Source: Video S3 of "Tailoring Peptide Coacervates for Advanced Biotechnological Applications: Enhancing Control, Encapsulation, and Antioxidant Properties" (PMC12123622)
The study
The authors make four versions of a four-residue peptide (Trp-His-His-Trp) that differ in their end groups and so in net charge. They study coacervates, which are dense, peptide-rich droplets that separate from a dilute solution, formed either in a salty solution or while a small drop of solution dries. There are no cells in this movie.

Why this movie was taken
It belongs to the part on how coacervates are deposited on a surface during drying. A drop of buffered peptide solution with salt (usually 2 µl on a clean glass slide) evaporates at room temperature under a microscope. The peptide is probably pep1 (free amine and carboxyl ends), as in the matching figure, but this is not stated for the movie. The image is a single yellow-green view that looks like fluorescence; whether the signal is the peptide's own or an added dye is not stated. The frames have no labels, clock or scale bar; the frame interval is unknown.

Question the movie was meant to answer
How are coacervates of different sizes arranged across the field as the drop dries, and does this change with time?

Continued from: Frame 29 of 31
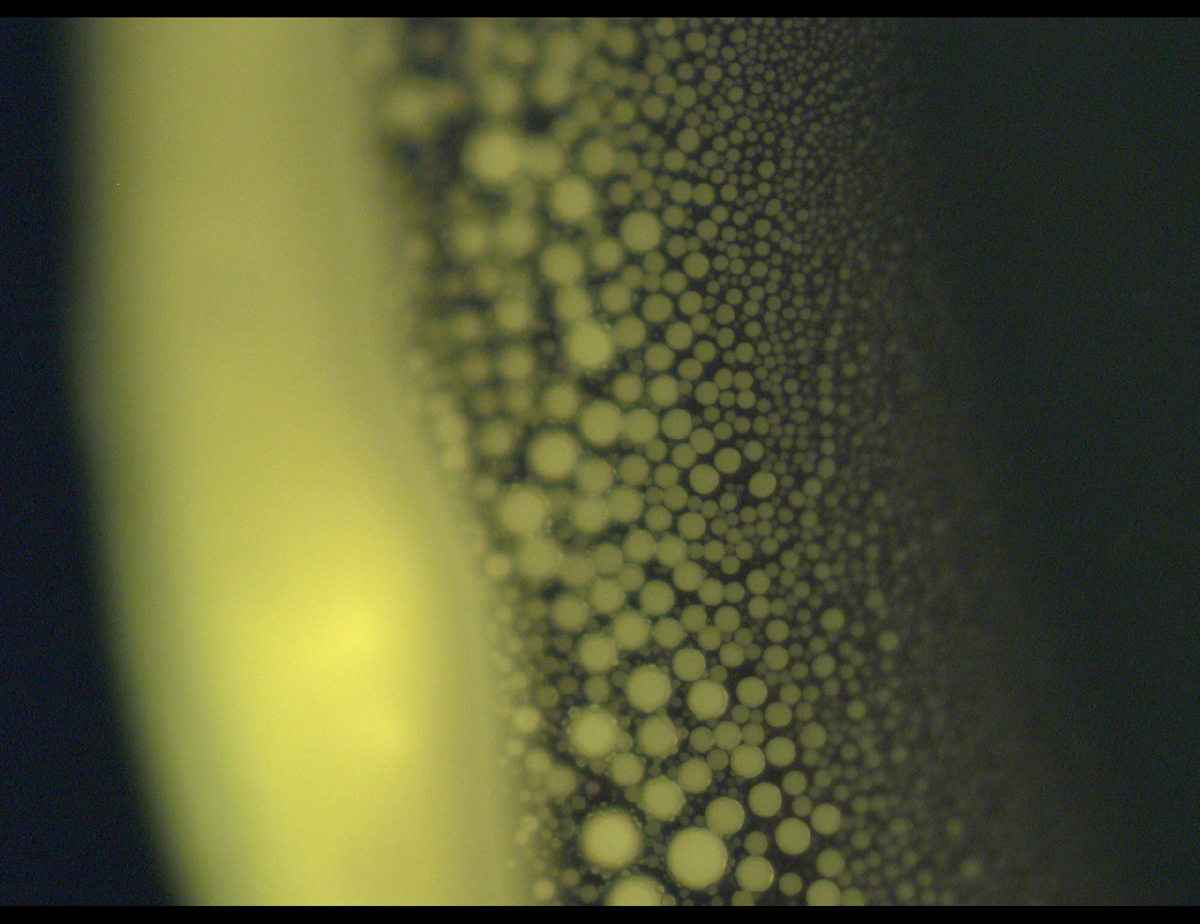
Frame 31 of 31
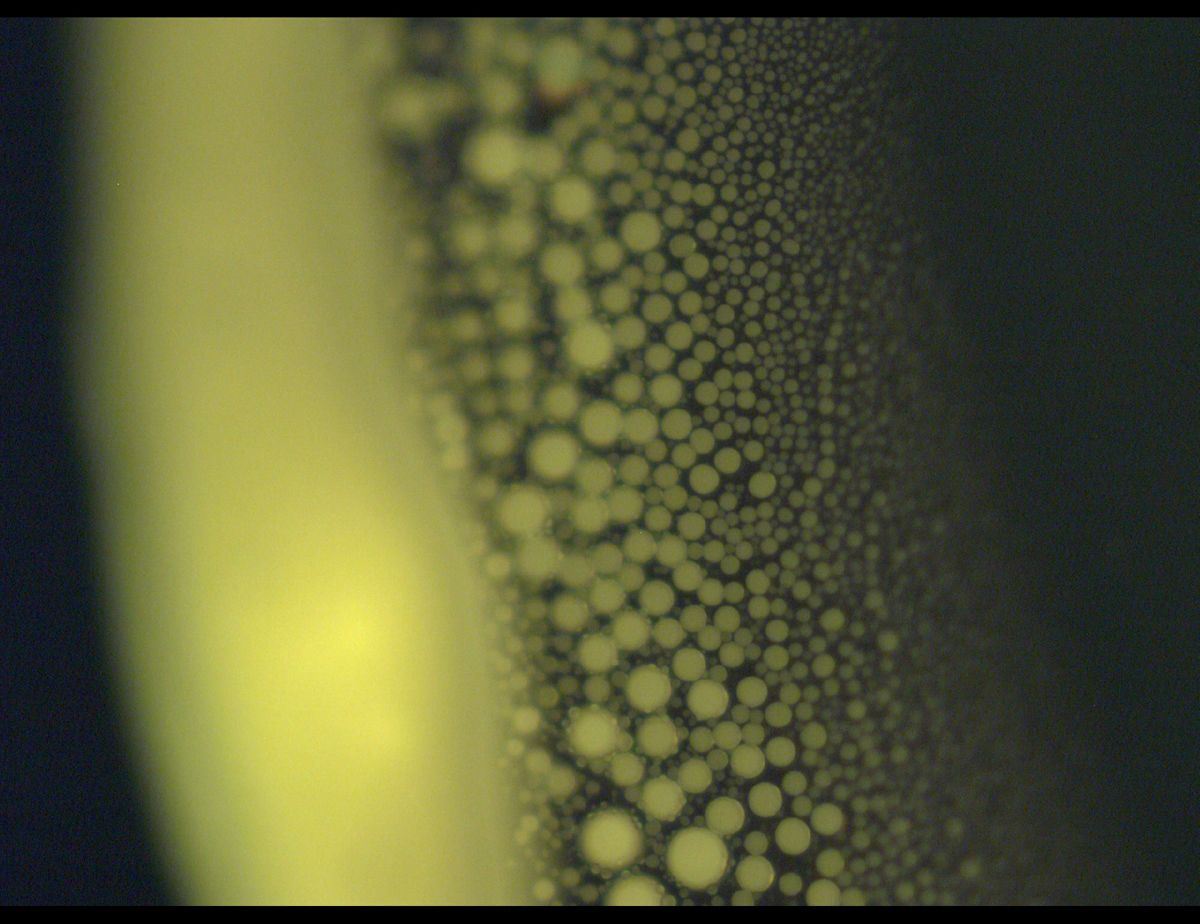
Coacervate fusion resumes among the large droplets near the peptide-rich band, so coarsening there has slowed but not stopped. At the far end of the edge, two large neighbours, still separate in frame 30, are giving way to one bigger droplet in frame 31. Colour fringes along one side suggest that peptide was moving during the exposure, so even these large, probably older droplets remain fluid. In the medium-sized zone, one coacervate became larger and slightly oval by frame 30, probably by absorbing a small neighbour, and has barely rounded since. Another swallowed a small droplet touching it in the same frame.

The band, inner fringe and most droplets are unchanged over this short interval. Across the movie, the size gradient, large near the band and fine inward, persists while scattered fusions coarsen it locally and the fine fringe has spread inward by about one large droplet's diameter. Droplets that did not fuse kept almost the same size, so fusion rather than peptide uptake explains the visible growth. The gradient was in place from the first frame, so its origin, probably earlier phase separation and longer growth at the edge, remains inferred.

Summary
The peptide has separated into dense coacervates and a dilute, salty solution beside a peptide-rich band, probably at the pinned contact line. Evaporation probably drove this first at the edge, before frame 1. Coacervates then coarsened by scattered fusions in every size class from the first frames, roughly half as often late in the movie as early. Later ones lay mostly where medium droplets give way to small, but in frame 31 two large neighbours were still merging. Some droplets lying against the band vanished without a neighbour growing (frames 4, 7 and 28), so the band, probably liquid too, seems to absorb them. Joining usually took about a frame, so the peptide phase still flowed. Some products were round at once; others stayed oval for ten frames or more, so glass contact, crowding or higher viscosity slows the final relaxation. Most contacts persisted, suggesting that slow film drainage or residual charge limits fusion.

Fine droplets reach farther inward throughout, by about one large droplet's diameter in all, fastest at first. Evaporation probably moved the phase boundary inward. A slight focus shift may help sharpen the fringe, since larger droplets soften a little, but the average peptide signal there also rises, which refocusing alone would not explain. Droplets that did not fuse changed radius by only 0.5 to 2%, so peptide uptake adds little visible growth. Frame numbers cannot be converted into elapsed time.

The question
Coacervates form a graded zone: largest beside or a little way from the peptide-rich band, medium farther inward, and finest at the dim interior. Tiny droplets also lie among the large ones and against parts of the band, so size does not fall perfectly with distance. This order persists from frame 1 to frame 31. It changes in two ways: fusion enlarges individual droplets within each zone, and the fine inner fringe advances, while unfused droplets hardly move. The movie answers the arrangement clearly, but change over time only partly: it misses the gradient's origin and final drying, covers one stretch of edge, and lacks time and length scales.

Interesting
First, rounding after fusion is uneven. One product of frame 7 began about a fifth longer than wide and was nearly round only much later, whereas those of frames 11 and 19 were round when first seen. Confidence in the difference is good, but its cause is open. Fusing isolated pairs at set distances from the glass and at increasing droplet age would separate wetting from stiffening. By contrast, close pairs of fusions (frames 11–12, 16–21) are not clearly more common than chance, so triggering of one merger by another is unsupported here.

Second, the largest coacervates keep rims of tiny satellites throughout, and many touching pairs stay separate, yet other large and medium droplets swallowed satellites or small neighbours (frames 4, 12 and 30). Residual charge or trapped films may delay fusion without preventing it, although overlap at different heights could mimic contact. Confocal stacks would settle the geometry; varying salt, pH and peptide end groups would test charge.

Third, the fine fringe advances while the band's outer edge stays put. This could mean phase separation spreading with evaporation, and confidence in the movement is high, in the cause moderate. Changing humidity should alter the front's speed, while a sealed drop at fixed focus should stop it; tracer beads would reveal any flow.

